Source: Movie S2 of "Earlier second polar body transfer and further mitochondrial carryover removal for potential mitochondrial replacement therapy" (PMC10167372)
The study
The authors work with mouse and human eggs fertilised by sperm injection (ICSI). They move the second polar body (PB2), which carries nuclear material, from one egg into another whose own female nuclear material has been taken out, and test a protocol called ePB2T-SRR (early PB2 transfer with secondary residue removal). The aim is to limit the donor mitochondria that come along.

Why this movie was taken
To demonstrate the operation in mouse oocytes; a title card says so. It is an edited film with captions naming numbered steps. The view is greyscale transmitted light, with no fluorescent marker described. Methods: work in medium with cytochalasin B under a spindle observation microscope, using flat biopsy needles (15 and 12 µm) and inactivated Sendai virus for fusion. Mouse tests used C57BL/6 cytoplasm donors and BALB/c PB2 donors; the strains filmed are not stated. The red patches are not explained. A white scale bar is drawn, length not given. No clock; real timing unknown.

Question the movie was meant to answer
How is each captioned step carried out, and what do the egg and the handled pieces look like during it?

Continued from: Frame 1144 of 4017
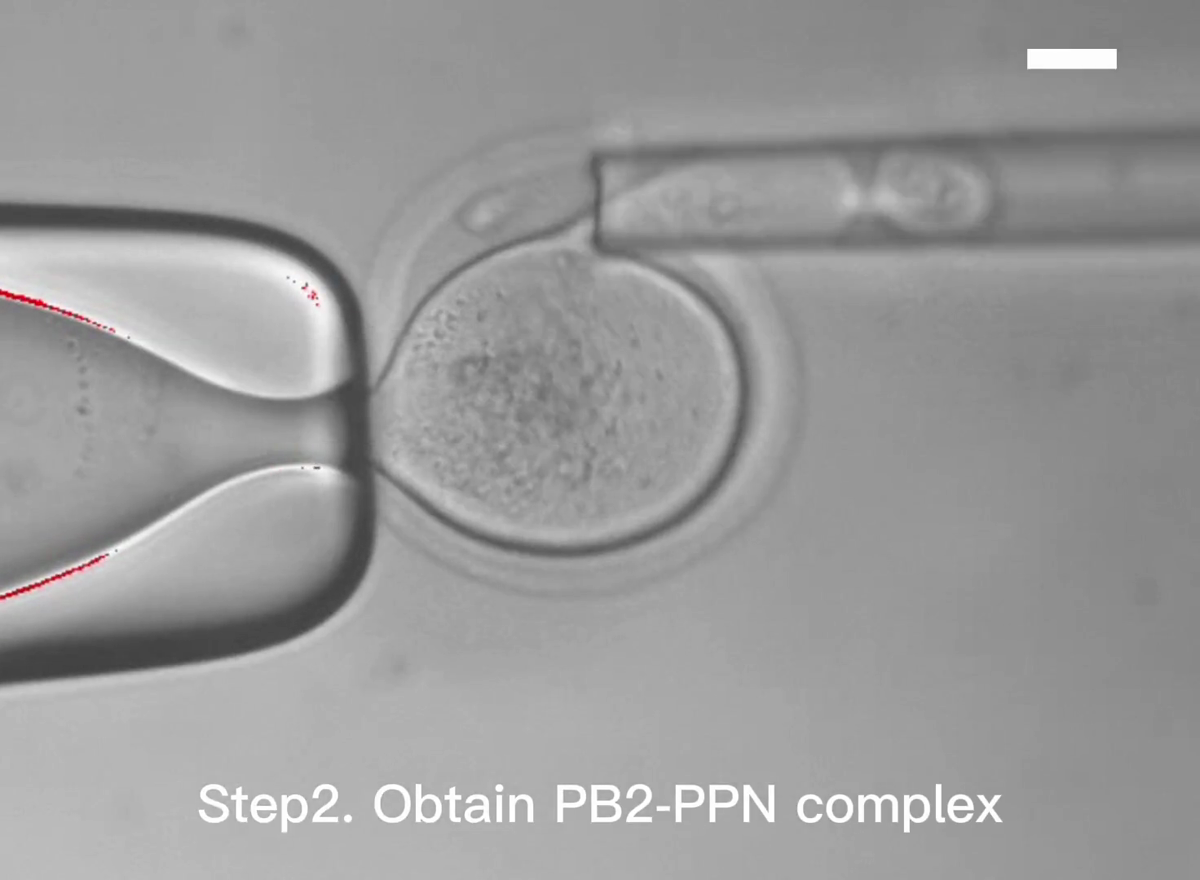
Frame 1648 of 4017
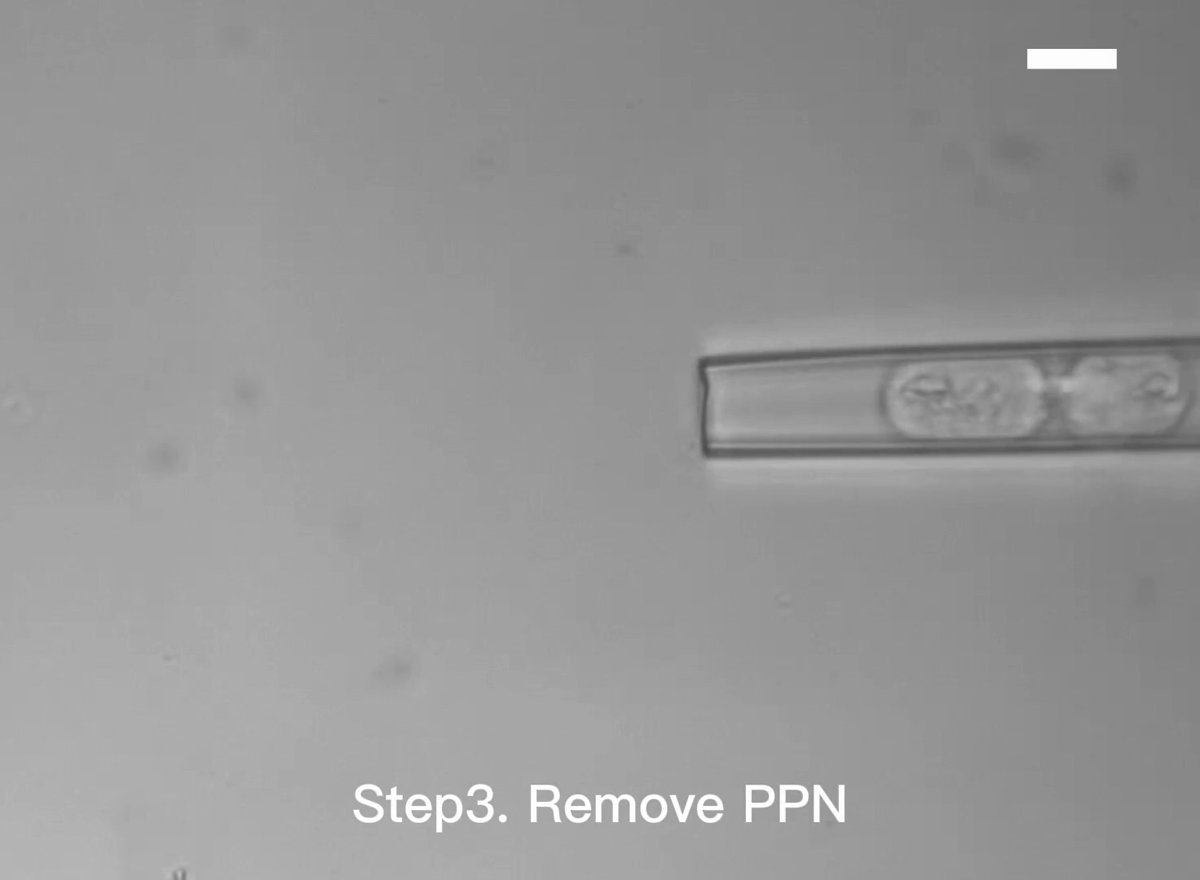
The egg has given up its PB2–PPN complex and sealed behind it. The tapered strand to the lobe has parted, the cortex is smooth again with no visible leakage, and the first polar body fragment stays beneath the opened zona. Pushed out into medium PPN first, the complex keeps its dumbbell shape, so the neck is a real physical link rather than an effect of confinement. After a cut, both lobes have rounded up while the neck stays narrow; the cortex has relaxed, probably during the 30–60 s rest named on the card. The PPN then has roughly 1.4 times PB2's volume, close to the planned 1.5. The next card calls what will be kept a "PB2-spindle complex", supporting the telophase bridge reading. Bundled midzone microtubules probably help that neck resist pulling. Both lobes hold small vesicle-like bodies, weakening my suggestion that one of them was the forming nucleus.

PB2 is drawn back into the needle first and the PPN follows, which leaves the PPN nearest the mouth. The complex is then carried deeper, probably for transfer to viscous PVP. There, swinging the needle should let drag shear off the PPN, discarding the egg's chromatin and most attached cytoplasm, with its mitochondria. Both lobes are still joined, so this has not happened yet.

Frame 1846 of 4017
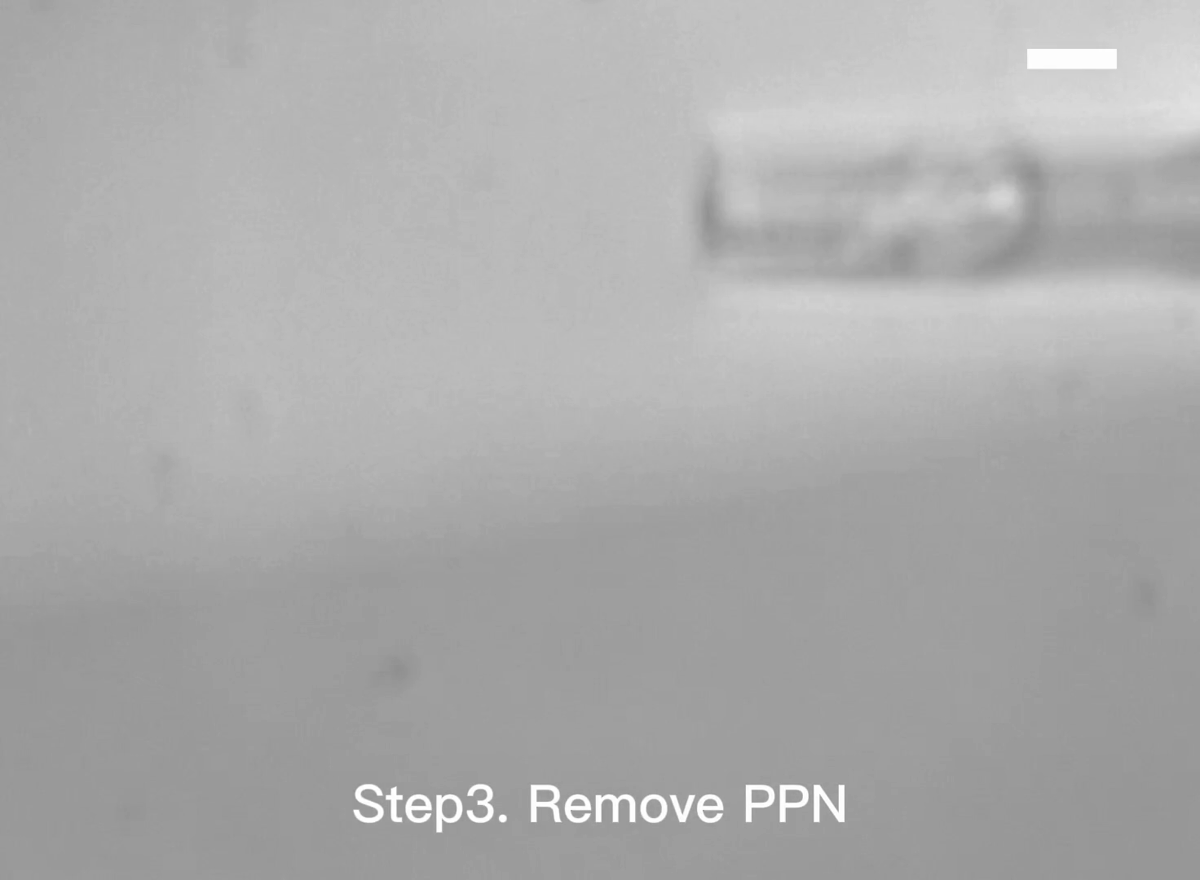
The egg's own chromatin is now being discarded: the PB2–PPN complex has been pulled apart at its neck, and PB2 stays in the needle. The larger lobe, identified as the PPN by the captioned step, is eased out as far as the neck. The needle then sweeps sideways one way and back the other, and the lobe trails behind each time. The first sweeps stretch the neck into a tether; on a later return the tether thins to a strand and parts. Drag from the medium, probably viscous PVP, therefore does the pulling, as I proposed.

The freed lobe stays oval and vesicle-filled, without visible swelling or leakage, and keeps a thin filament ending in a bead. This is probably a membrane tether that sealed as it broke, perhaps around some spindle microtubules. PB2 carries a tapered tail in the needle as it is lifted away, possibly the retained spindle remnant, although unlabelled light cannot show microtubules.

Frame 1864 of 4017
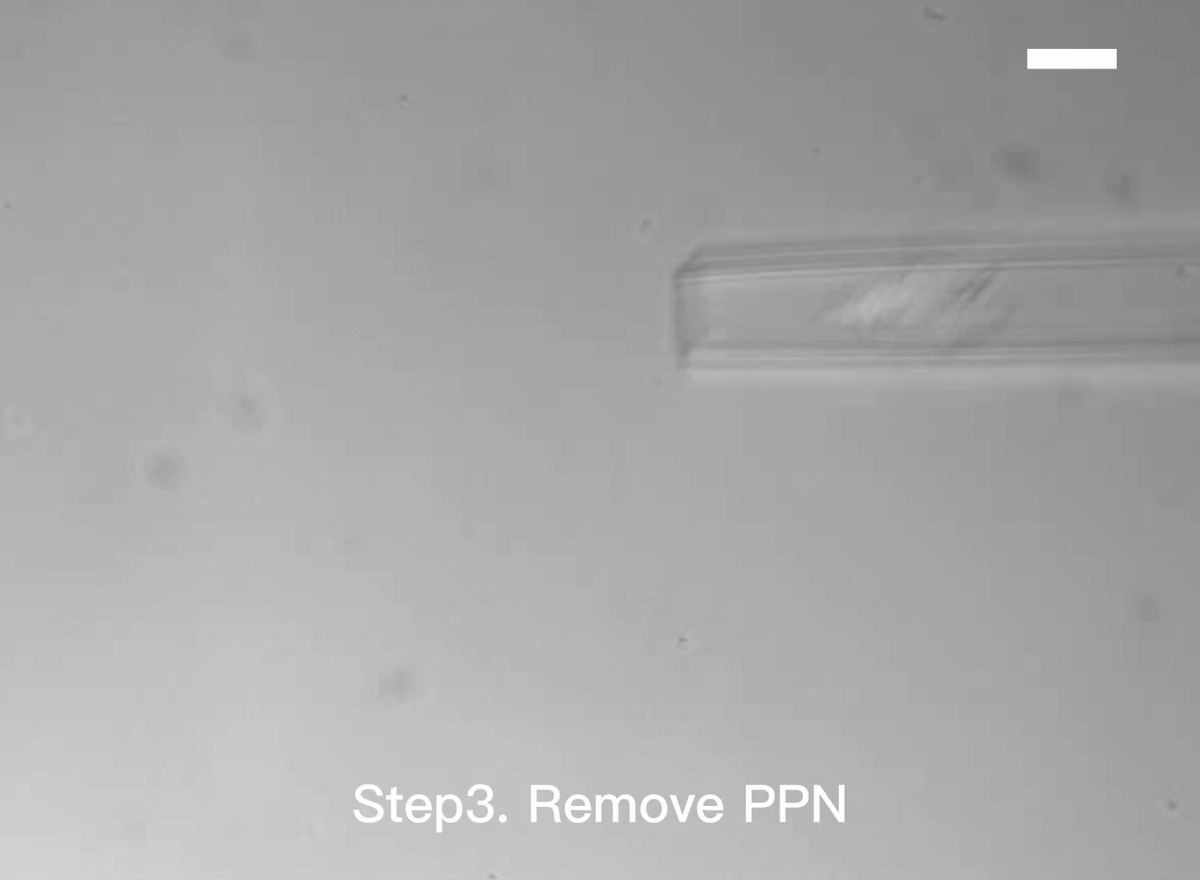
PB2 now sits alone in the needle, cut off from the egg's own chromatin, and it keeps its shape with no visible leakage or swelling. It stays about the same distance from the needle's mouth as the needle is repositioned and refocused, so it is being held rather than drawn in or expelled. Its end toward the mouth, where the PPN was attached, still tapers. That fits a neck that sealed when it broke and has not fully rounded up, perhaps because residual midzone microtubules stiffen it; cytochalasin B targets actin, not microtubules.

Oblique streaks cross PB2 at the end, but they lie along the needle's diagonal movement at that moment, and the glass walls are smeared too. They are motion blur, not aligned spindle microtubules, so a retained spindle is neither shown nor excluded. The bright spot at PB2's rounded end disappears as focus changes, so it was probably light focused by the curved cell, not a nucleus.

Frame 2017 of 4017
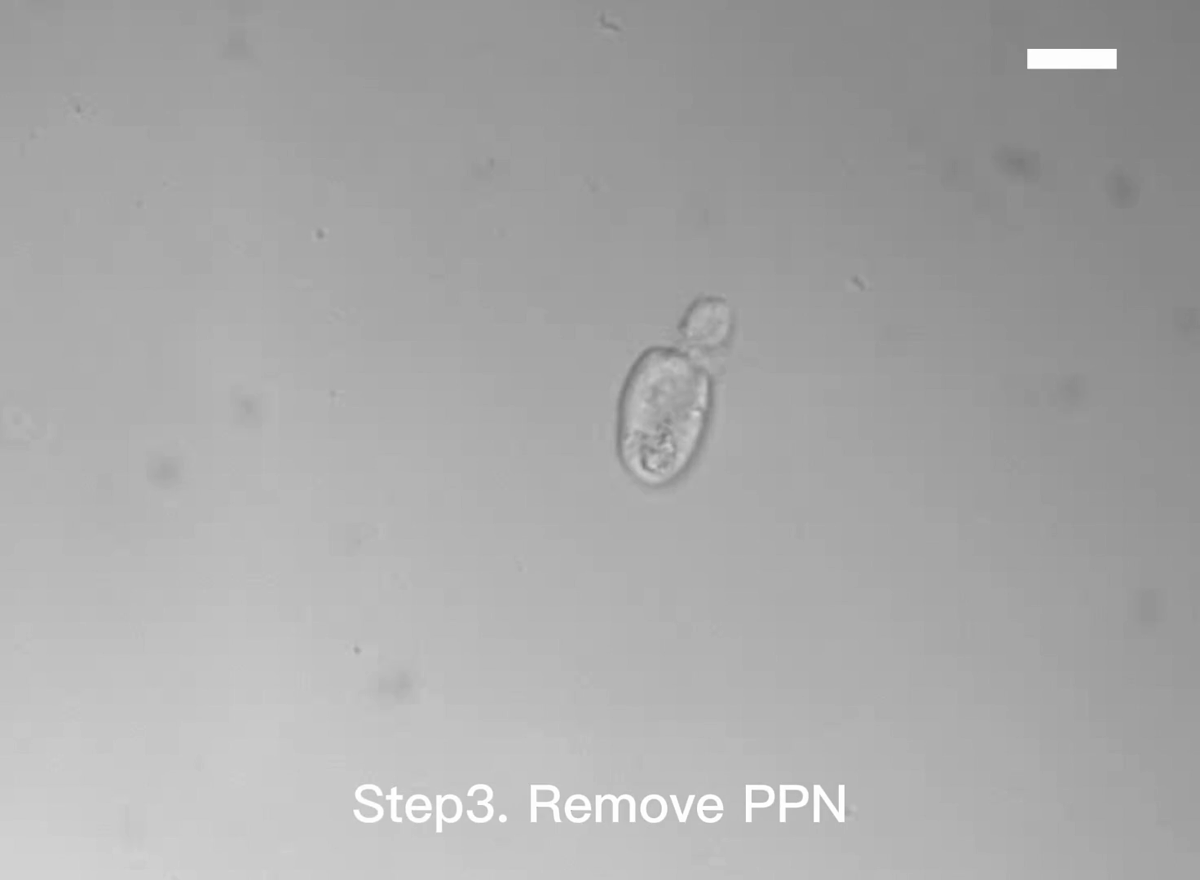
PB2 has been released from the needle intact, and its tapered end has drawn up into a small round lobe. In sharp focus inside the glass, a small rounded tip already shows at that end. PB2 leaves the needle lobe end first and stretched out; once free, the lobe stands out as an oval bead and then rounds further as PB2 turns passively in the flow. Surface tension probably pulls the stretched neck cytoplasm and membrane into this bead, while a narrow, crumpled junction keeps it from merging back. The lobe may hold spindle remnant, donor cytoplasm or both, so it is a plausible target for the coming residue removal, though no chromatin or microtubules can be seen.

A cluster of vesicle-like bodies stays at the larger lobe's opposite end, both in the needle and after release. Vesicles also filled the discarded PPN, so they do not distinguish the two pieces; PB2's identity rests on its apparent continuity in the needle. No leakage or swelling is visible.

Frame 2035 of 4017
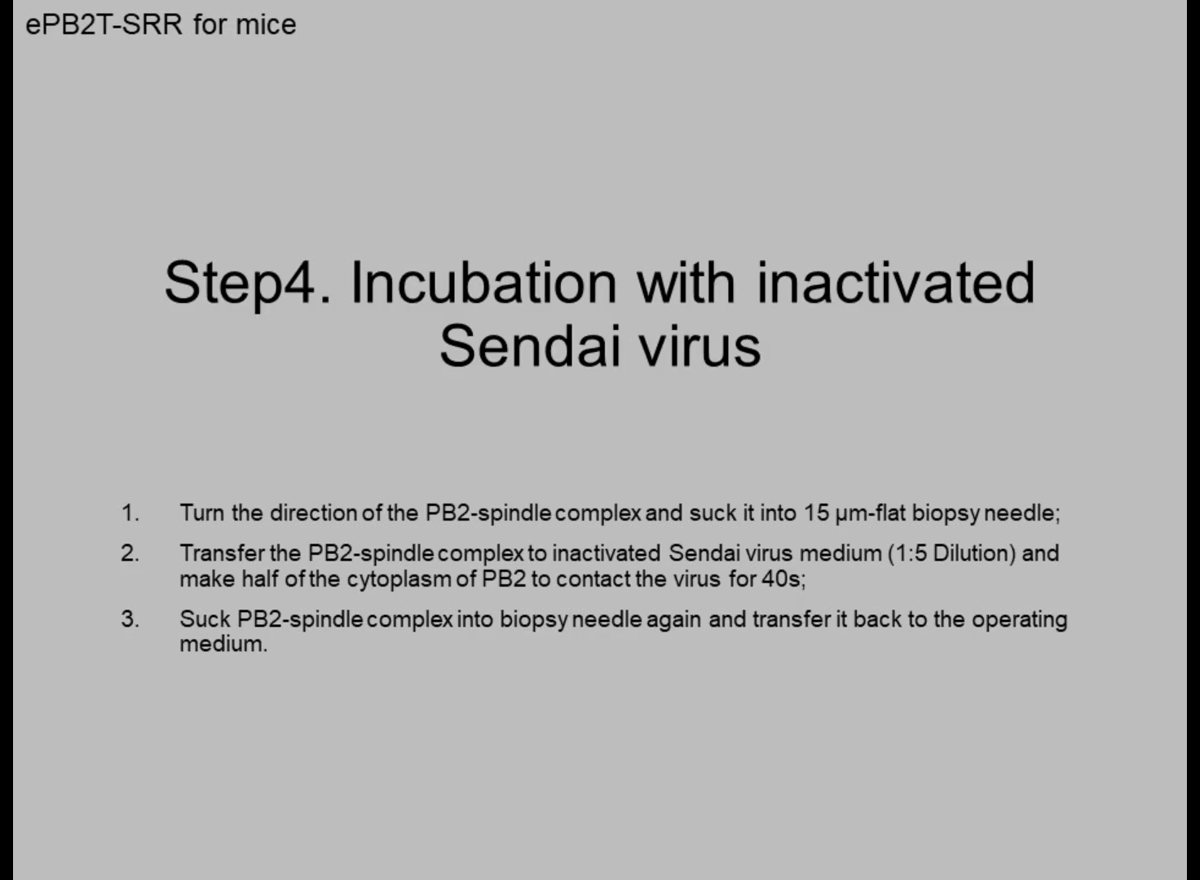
PB2 is holding its two-lobed shape before being primed for fusion. In the last live frames the small lobe neither merges back nor separates, and there is no visible leakage. The quick rounding has therefore settled into a stable form, probably held by the narrow junction. The card still calls the kept piece a "PB2-spindle complex", which favours spindle remnant in the small lobe but does not show it.

The card says PB2 will be turned, then half its cytoplasm exposed to virus for 40 s. Inactivated Sendai virus cannot replicate, but its HN protein still binds sialic acid on cell surfaces and its F protein merges membranes. The tapered end faced the needle's mouth earlier, so turning probably presents the rounded end to the virus and shields the small lobe. That would limit where PB2 can fuse with the recipient egg, perhaps leaving the rest accessible for residue removal. No virus contact or fusion has been seen yet.

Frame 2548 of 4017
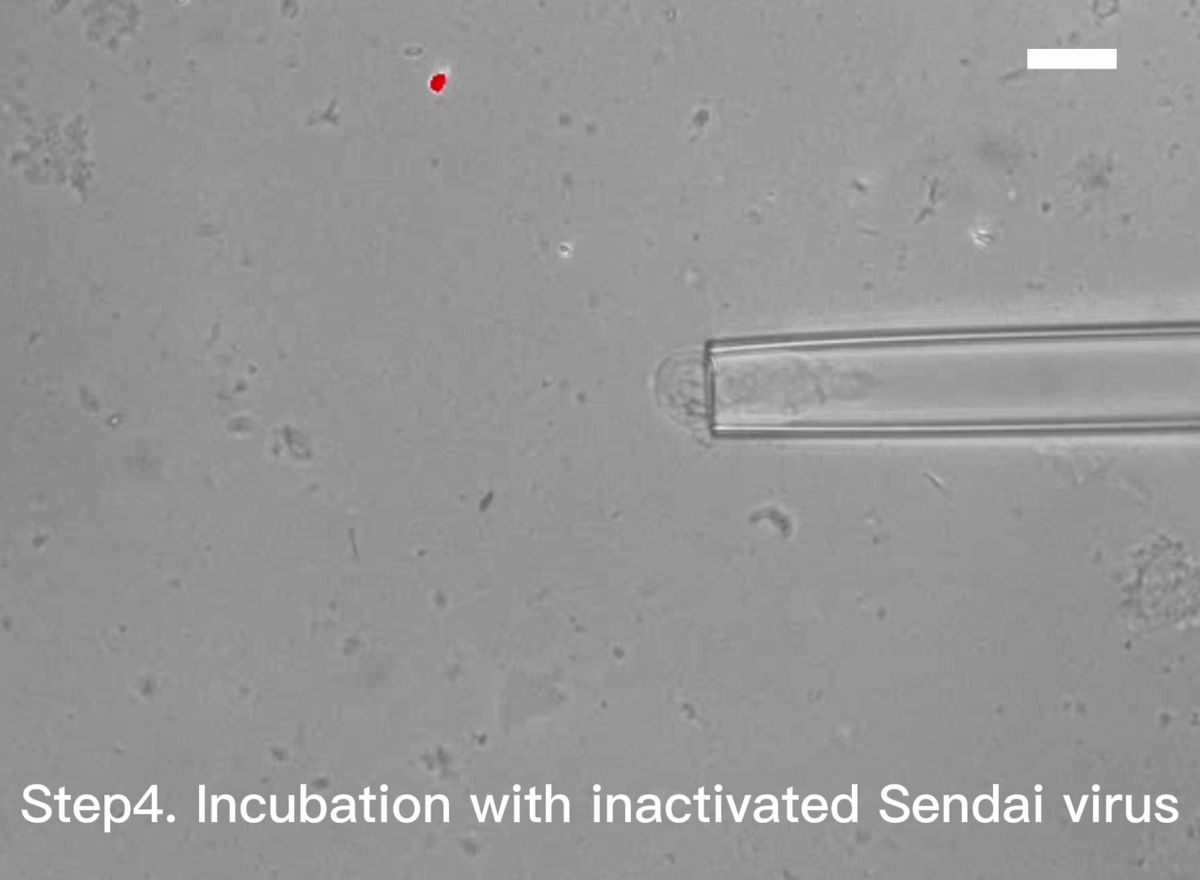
PB2 is being primed for fusion on one side only. After a cut its large lobe has rounded up, but the small lobe still stands off on a narrow junction in open medium, so neither confinement nor a zona holds it apart. PB2 now lies with the small lobe toward the needle, enters lobe first, and is carried into a debris-rich drop, probably the virus medium. Its rounded end, containing much of the vesicle-like cluster, is then pushed out of the mouth while the small lobe stays deep inside. This confirms the orientation I predicted.

The large lobe is about as wide as the bore, so it plugs the needle and probably limits virus reaching the rest. On the exposed cap, HN probably docks on sialic acid, leaving viral F protein ready to join this membrane to the egg's. The particles in view are far too large to be single virions, and binding cannot be seen.

PB2 stays intact, without swelling. The later part of the hold is a still picture, so its steadiness there is no evidence, and the captioned 40 s cannot be confirmed. When movement resumes, the cap recedes as the small lobe moves deeper, so PB2 is sliding inward rather than shrinking.

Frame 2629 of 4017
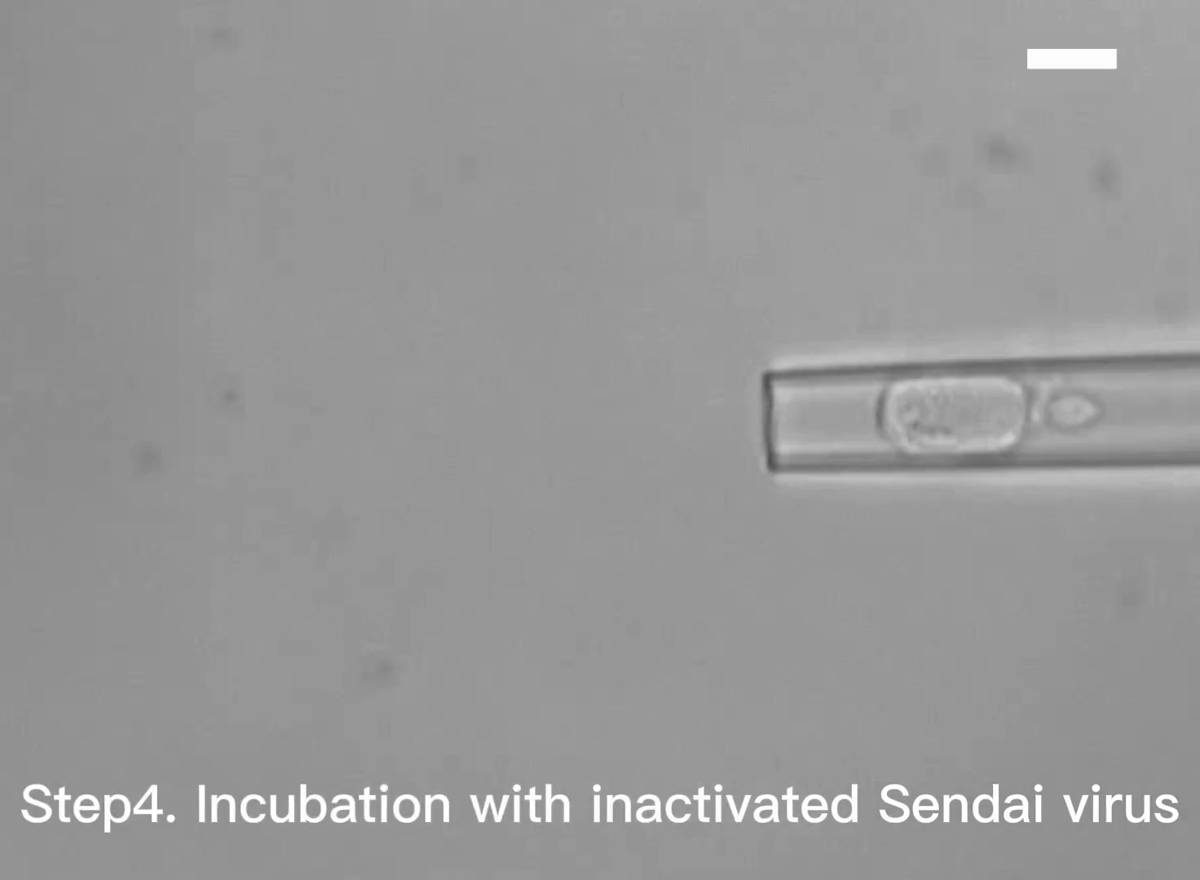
PB2's brief, one-sided exposure to the virus ends: the whole cell is drawn inside the needle and lifted out of the debris-rich drop into much cleaner surroundings, probably on its way to the recipient egg. Any virus docked on its cap should travel with it, since HN holds sialic acid on the cell surface, although virus-laden fluid ahead of PB2 in the needle could keep the exposure going. Bound virus and fusion remain invisible.

The cap that was exposed still faces the mouth, so PB2 would leave the needle primed side first. The large lobe spans the bore and takes on a blunt, barrel-like shape, with no visible leakage or swelling. Its cortex therefore yields to the glass while the membrane holds. The small lobe trails behind the narrow junction and stays distinct throughout, so the virus step has not caused the two lobes to merge. Changes in their brightness follow refocusing, and reveal nothing about a spindle.

